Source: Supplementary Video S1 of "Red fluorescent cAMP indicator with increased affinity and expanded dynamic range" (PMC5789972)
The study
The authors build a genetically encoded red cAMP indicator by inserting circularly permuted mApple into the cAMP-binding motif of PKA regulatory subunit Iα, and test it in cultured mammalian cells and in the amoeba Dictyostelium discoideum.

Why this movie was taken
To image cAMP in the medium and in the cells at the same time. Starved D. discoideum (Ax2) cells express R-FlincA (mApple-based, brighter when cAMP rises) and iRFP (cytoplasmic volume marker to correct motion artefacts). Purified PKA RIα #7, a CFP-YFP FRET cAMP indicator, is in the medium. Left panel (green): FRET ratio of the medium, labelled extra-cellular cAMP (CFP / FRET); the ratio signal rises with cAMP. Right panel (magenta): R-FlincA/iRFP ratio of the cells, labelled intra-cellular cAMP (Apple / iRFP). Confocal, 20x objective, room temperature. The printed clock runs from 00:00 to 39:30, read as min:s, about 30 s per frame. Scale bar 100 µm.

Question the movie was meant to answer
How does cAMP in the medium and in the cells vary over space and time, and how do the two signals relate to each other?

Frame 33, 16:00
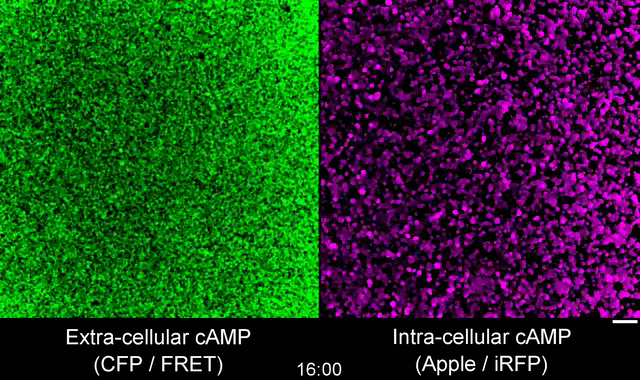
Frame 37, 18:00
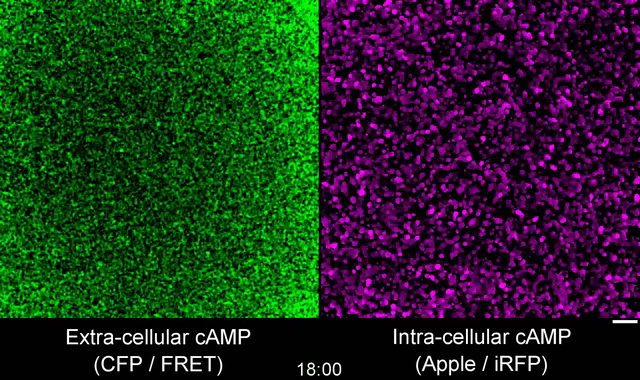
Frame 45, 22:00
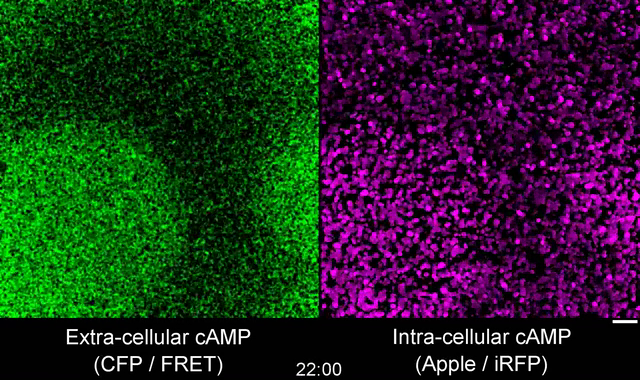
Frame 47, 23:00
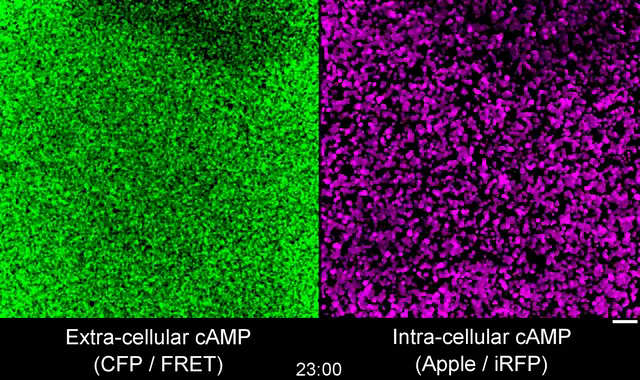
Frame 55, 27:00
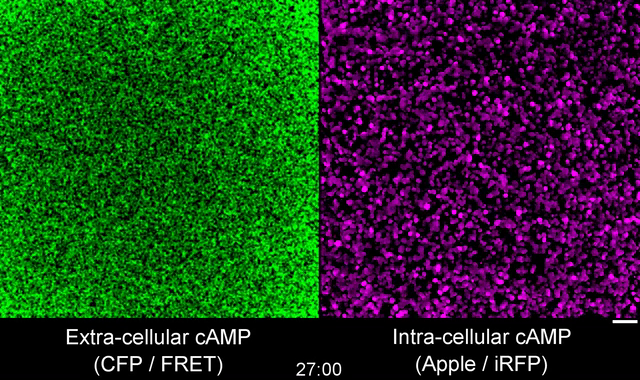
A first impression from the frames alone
The third wave nucleates spontaneously inside the lawn after the longest silence and deepest clearing. The frames show a patch about 200 µm across, high in both pools at 21:00 and surrounded by low medium. By 22:00 it has grown into a rounded domain. It is the only initiation clearly inside the field. It follows the longest local gap between fronts (about 9 min, against 7-8 min for the others), when the FRET ratio is near its lowest of the movie. The notes also report slight R-FlincA brightening at the focus at 20:30. Inference: when no outside wave arrives, the most recovered cells fire themselves, so clearing and time since the last wave may set where a new centre appears. The alternative is a fixed pacemaker group that is usually overrun by earlier waves.

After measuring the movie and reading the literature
New cAMP wave starts inside the cell lawn
In one of five new wave rounds, a cAMP wave started from a small patch of amoebae inside the view, as the authors already reported; the patch was well rested and fairly cleared of cAMP but not the most so, and one event cannot show why it started there.

What cannot be tested comes first: one movie holds one clear interior nucleation among five new wave onsets, so no cause can be established.

Starving Dictyostelium relay cAMP as travelling pulses, here mostly entering from the left. At 21:00 a patch 206 µm wide lights up in the medium and in the cells, clear of the left edge, and by 22:00 it is a disc of more than 800 µm. Arrival times fit a source inside the field in both channels, with normal front speed. A cell signal 30 s earlier is suggestive only. A second domain appears at the right edge in the same round; whether it starts inside is undecidable.

The source paper already reports this. Fig. 4b boxes the focus at 21:00, Fig. 4d maps its cell timing, and the text describes a de novo centre fired by 13 cells together.

What remained was the first reader's idea that waiting time and clearing chose the site. In time it fits: the gap at the focus was 8.5-8.8 min against 7.4-7.8 in adjacent rounds, and the preceding FRET trough was the deepest. That is one event, and the late outside front alone would lengthen the gap.

In space the evidence is mixed. The strict form is contradicted: 19-21 of 169 tiles had waited longer, 44 of 169 were lower in FRET relative to their own mean, and the upper-left edge stayed silent beyond 10 min. Yet the focus is in the top 13% for waiting, and only 8-9 of 169 separate tiles beat its combined recovery and clearing rank. Within the left strip it is less special, 33-115 of 225 overlapping tiles scoring better. Estimates also shift with which channel defines the focus. A bias towards well-recovered places is therefore neither shown nor excluded.

A fixed pacemaker is not favoured but survives weakly. The place does not lead consistently in waves 1, 2 or 5, but leads its neighbours by 6-7 s in wave 4 in both channels. That wave's source lies about 250-360 µm away, so front curvature may explain it; cells were not tracked.

The best reading is cluster firing in an excitable lawn when an outside front ran late, inferred from this event and in line with published accounts of a refractory wait then random firing, random spikes that drive a population and modelled spontaneous centres. Fig. 4c's pulse times do not match the movie by eye and could not help. Real, already published, and its site rule unresolved.

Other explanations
1. Recovery and clearing set the site. Strict form (the focus is the extreme): contradicted, 6 of 169 separate tiles match or exceed it on both; about 0.05. Weak form (one of several well-recovered places, then chance): compatible with the best explanation, not tested beyond n = 1; about 0.4 to contribute. The right-edge domain fired after 6.4-7.6 min in less cleared medium (0.64-0.72 of own mean against 0.47), but it sits at the border and may come from outside, so it is weak counter-evidence.
2. Fixed pacemaker cluster normally overrun. For: in wave 4 the same place leads its neighbourhood by 6-7 s (rank 11-29 of 361 in both channels) and the source is nearby. Against: no consistent lead in waves 1, 2 and 5 (-3 to +4 s, ranks 62-345 of 361). So it leads in 2 of 5 waves, one being the event itself; a lead in wave 4 may only reflect front curvature near the source. Lead is far below the 30 s sampling. Slow drift of the cluster is not excluded. About 0.2.
3. Shifting or spiral source left of the field: fitted sources scatter along the left side. No rotating tip noticed in the frames viewed, but I ran no tip or phase-singularity analysis. About 0.15.
4. Local cell density: 39 of 169 tiles have higher occupancy; 130-218 of 625. Crude proxy. About 0.1.
5. Display or bleaching artefact: two separate ratio channels agree on place and time. Under 0.02 for the wave; the trough depths remain open to bleaching.

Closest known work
Nearest: PMC5789972 (source, opened): the same event in the same frames. Left as new: only the tile test of waiting time and clearing, n = 1, inconclusive.
PMC10027319 (opened, passages): circular waves from spontaneous firing, a minimum wait then random firing, varying sources with 5-9 min periods, individual pacemakers argued against and clusters allowed. Same logic; the passages read concern cell cAMP, not the medium.
PMC4332153 (opened, passages): random spikes of one or a few cells drive the population; degradation needed for coherence. No nucleation site mapped.
PMC6408547 (opened, passages): model centres appear in denser areas and within a window of degradation rates. Links clearing to centres globally, not tile by tile.
PMC4643012 (opened, passages): review and models comparing target-wave origins with the map of cell properties. Same question, in simulation.
PMC8601469, PMC5396852 (opened, passages): models of waves from random firing and of leaderless aggregation.

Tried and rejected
My first draft said the idea fails the first reader's own refutation test. That was too strong: the test asks whether the focus is no more recovered or cleared than its surroundings, and it is above most tiles. Withdrawn.
Positive control for the onset maps: wave 3, where the focus comes out first of 169 tiles in both channels; the local-lead measure gives -9 to -21 s there, rank 2-15 of 361.
R-FlincA versus medium lag: medians within 5 s, below sampling, not used.
A small R-FlincA after-bump at 17.5-18.5 min as precursor: also seen field-wide and after other waves.
Correlation of waiting time with arrival in wave 3 (-0.54 left half, -0.49 all) runs in favour of the idea, but both depend on distance from the left side.
Clearing over the whole field correlates with arrival at +0.31 (more cleared, earlier), which also runs in favour.
Higher troughs after wave 3 (102-105): accumulation or acceptor bleaching, not separated. Wave 5 onsets were incomplete in a check and redone in a check.
Could not be run: cell tracking over five waves (not attempted at this resolution and 30 s sampling), raw CFP, YFP and iRFP checks, other fields.

